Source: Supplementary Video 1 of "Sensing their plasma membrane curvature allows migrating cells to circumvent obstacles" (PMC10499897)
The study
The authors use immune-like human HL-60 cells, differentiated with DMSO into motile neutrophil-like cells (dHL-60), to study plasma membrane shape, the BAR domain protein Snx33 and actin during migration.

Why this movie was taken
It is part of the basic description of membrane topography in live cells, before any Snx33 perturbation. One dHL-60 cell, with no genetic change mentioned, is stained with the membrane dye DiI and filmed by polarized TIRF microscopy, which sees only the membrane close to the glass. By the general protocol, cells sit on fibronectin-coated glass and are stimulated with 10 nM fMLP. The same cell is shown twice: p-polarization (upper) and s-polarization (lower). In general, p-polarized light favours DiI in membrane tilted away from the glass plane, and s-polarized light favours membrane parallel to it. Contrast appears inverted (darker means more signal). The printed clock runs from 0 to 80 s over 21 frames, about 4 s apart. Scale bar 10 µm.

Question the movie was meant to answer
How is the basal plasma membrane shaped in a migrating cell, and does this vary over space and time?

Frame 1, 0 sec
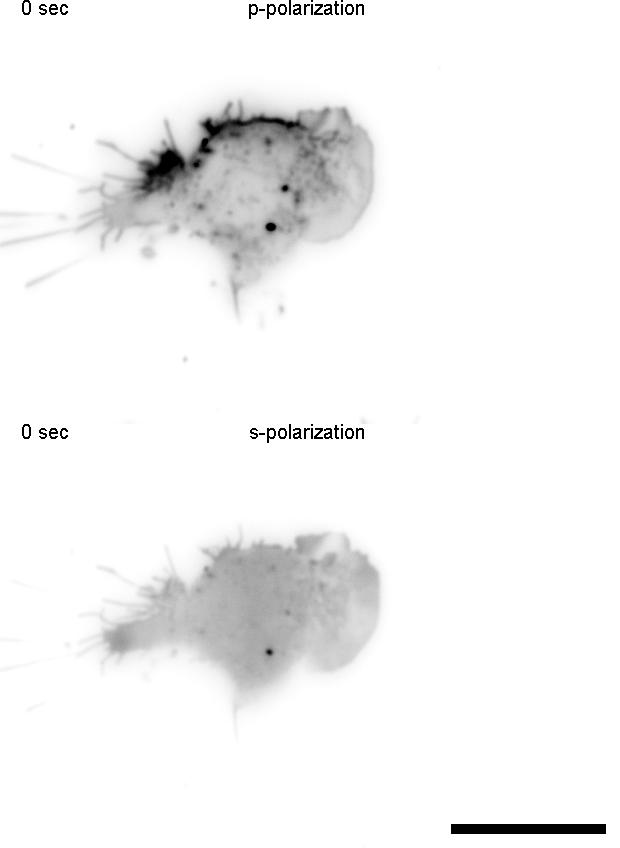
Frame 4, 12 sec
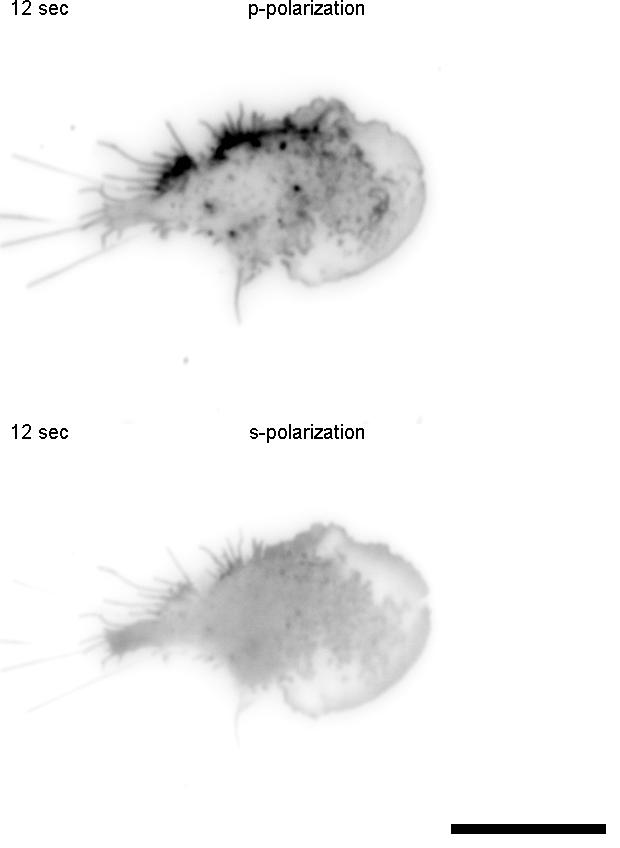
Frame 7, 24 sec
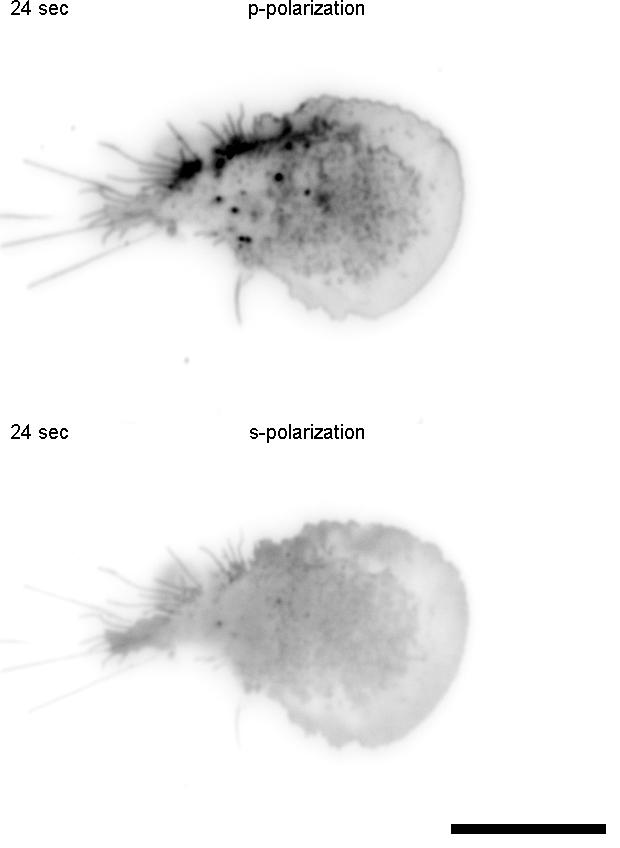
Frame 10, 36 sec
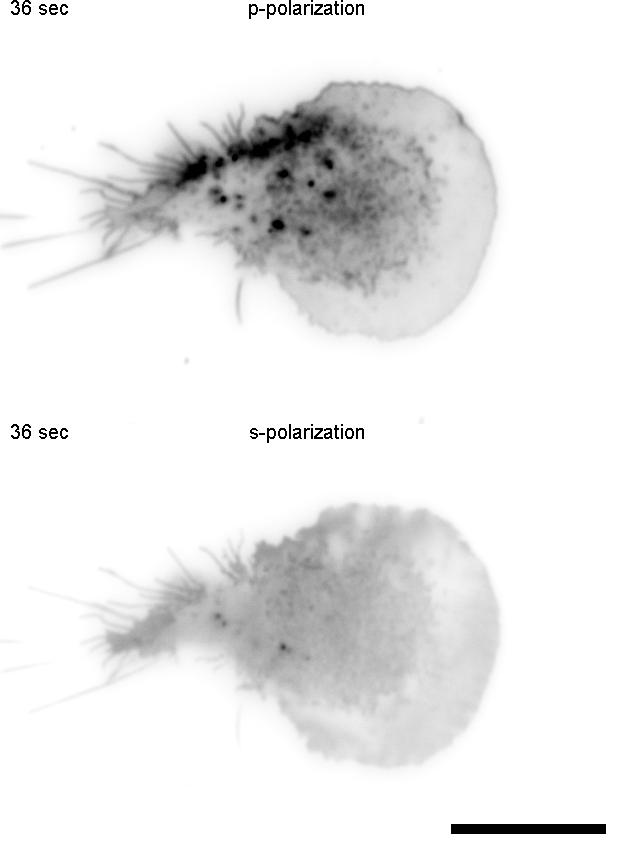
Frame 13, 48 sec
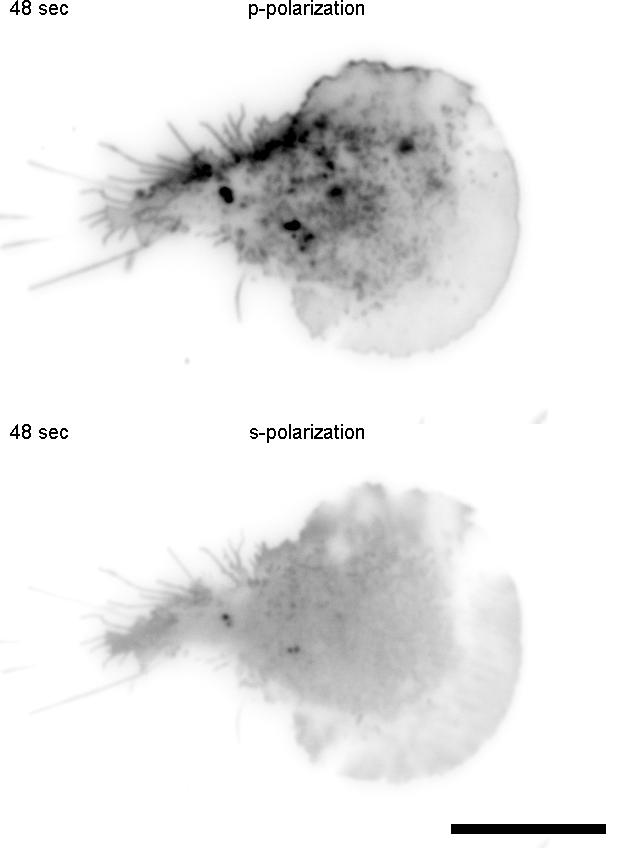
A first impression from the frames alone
The fine membrane texture reverses its front-rear distribution within 80 s. Seen: at 0-8 s the centre of the body is a comparatively smooth p oval, and dense p-bright puncta and ridges lie ahead of it, just behind the lamellipodium. At 24-36 s the texture fills the centre. By 64-80 s the front half of the base is mostly smooth and fine texture is concentrated in the rear half, including places that were smooth at the start. The texture therefore neither stays at a fixed distance behind the front nor only remains where it formed. Simple unfolding by spreading also fits poorly, because texture becomes more extensive during the fastest spreading (0-36 s) and recedes from the front once spreading slows. Inference: the folds may form as new membrane is laid down, flatten as contact matures, and form again toward the rear where membrane gathers. A travelling actin or curvature-protein state could also do this.

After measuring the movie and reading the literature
Underside membrane signal shifts rearward in one cell
In one crawling immune-like cell (1 of 1 that could be tested), the signal from tilted membrane on the underside was stronger toward the front at first and stronger toward the rear 80 seconds later, mainly because a calm rear area filled in; the cause is untested.

First, the limits. This is one cell, one event; none of the three other movies opened repeats it and none can properly test it. The movie has no marker to separate surface membrane from vesicles, and no actin or curvature-protein reporter.

The cell's rear stays largely pinned while its front advances about 14 µm. Within the contact zone, the p/s ratio, which rises with membrane tilt by established polarized-TIRF logic, is higher in the front half at the start (1.35, CI 1.23-1.49) and lower at the end (0.84, CI 0.78-0.90). Absolute fine texture goes from 1.30 at 8 s to 0.84 at 80 s. Two measures do not fully agree. Texture divided by s ends at 0.89 with a CI reaching 1.01, and texture divided by local p never flips. The secure finding is therefore loss of a front excess and a change in p/s polarity, rather than a clean reversal of graininess.

Most of this comes from the rear. At a fixed place, the calm rear oval doubles its texture (2.34 to 4.81) and nearly doubles its p signal while s stays flat. The early front patch remains textured, so fixed windows end nearly equal: texture ratio 1.59 to 0.94, p/s 1.80 to 1.01. Membrane covered last starts with less texture, which tips the cell-wide balance rearward. Focus is steady, and bleaching would lower, not raise, the rear.

Does contact flatten the folds, as the first reader proposed? Partly: s-normalised texture falls with age in all three cohorts and by over a third in one front window. But the oldest cohort is flat from 24 s, and its absolute texture rises. Rising s explains part of the fall. Re-formation at the rear from front membrane is untested.

The pattern does not visibly travel in frames 7-21: shifts are mostly 0-1 pixel, and features turn over in tens of seconds. Earlier frames were not tracked, the front matches are weak around frames 7-9, and the rear oval drifts about 0.7 µm forward.

The best reading is rear in-filling by tilted membrane plus a less textured late front; vesicles near the glass are a live rival. The paper shows this cell at 0, 8 and 16 s and calls its patterns dynamic; Supplementary Fig. 1b-d was unavailable. Regional topography change in spreading neutrophils is already known, so what is left as new is narrow.

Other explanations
A. First reader's cycle of laying down, flattening with contact age and re-forming at the rear (about 20%). For: texture/s falls with age in 3 of 3 cohorts (frames 4-8: 0.073 to 0.061; 9-13: 0.075 to 0.048 at 40 s, 0.040 at 48 s on few pixels; 14-19: 0.058 to 0.046), and the low-front window falls by over a third per s. Against: the oldest cohort is flat from 24 s (0.060-0.061) and its absolute texture rises 3.5 to 4.3; s itself rises with age, so part of the fall is the denominator. Re-formation of the same membrane at the rear is untested.
B. Travelling actin or curvature-protein wave (about 5%). Against: no travelling band or shift in what was tested. Not testable here: no such reporter, 4 s frames, frames 1-6 not tracked.
C. DiI-bearing vesicles or internal membrane near the glass cause the rear rise (about 25%). For: large p-bright blobs multiply there, a few also in s. Against: texture and mean p rise in proportion, unlike diffuse haze. Not excluded.
D. Focus, bleaching or display scaling alone (under 5%). Against: sharpness stable, and bleaching would lower the rear. Bleaching can account for some of the absolute front decline.
E. Simple unfolding by spreading: poor fit, since rear and centre texture rises during fastest spreading.

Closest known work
Nearest opened: PMC5575107 (passages). DiI subdomain FRAP in neutrophils: surface wrinkledness is lost in the spread uropod tail and near phagocytic cups. Same: regional topography changes as neutrophils change shape. Differs: not basal pTIRF, and the tail is smooth. Left as new: the rear gain in p/s with flat s, and change of polarity, in one cell.
PMC10499897 (opened, source): same cell, dynamic patterns, no polarity measure found.
PMC6663088 (passages): DiI p/s TIRF reports axial curvature in RBL cells; no front-rear axis.
PMC5762918 (passages): ventral F-BAR waves with membrane undulation at about 1 µm/s; truly travelling, unlike what was tested here.
PMC5789089 (abstract only): pol-TIRF of clathrin-coated pits; a possible identity for puncta, untested.

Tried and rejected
First texture map (sigma 1-5 over local p) was dominated by blobs and edges; replaced by a finer filter with a blob veto. The s-alignment script failed, then gave offset (426, 3), overlap 0.95. Texture centroid falls behind the area centroid, but front advance alone contributes, so it is not proof. The p-front estimate was unreliable after frame 14 because an edge fold triggers it. Shift matching found no travelling pattern in frames 7-21. IRSp53 as proxy gave no flip. My earlier account put frame-of-reference change first; the fixed-window ratios from a check show that rear in-filling contributes more, so that was withdrawn. My earlier wording that all later cohorts start weaker was also narrowed to the last one.

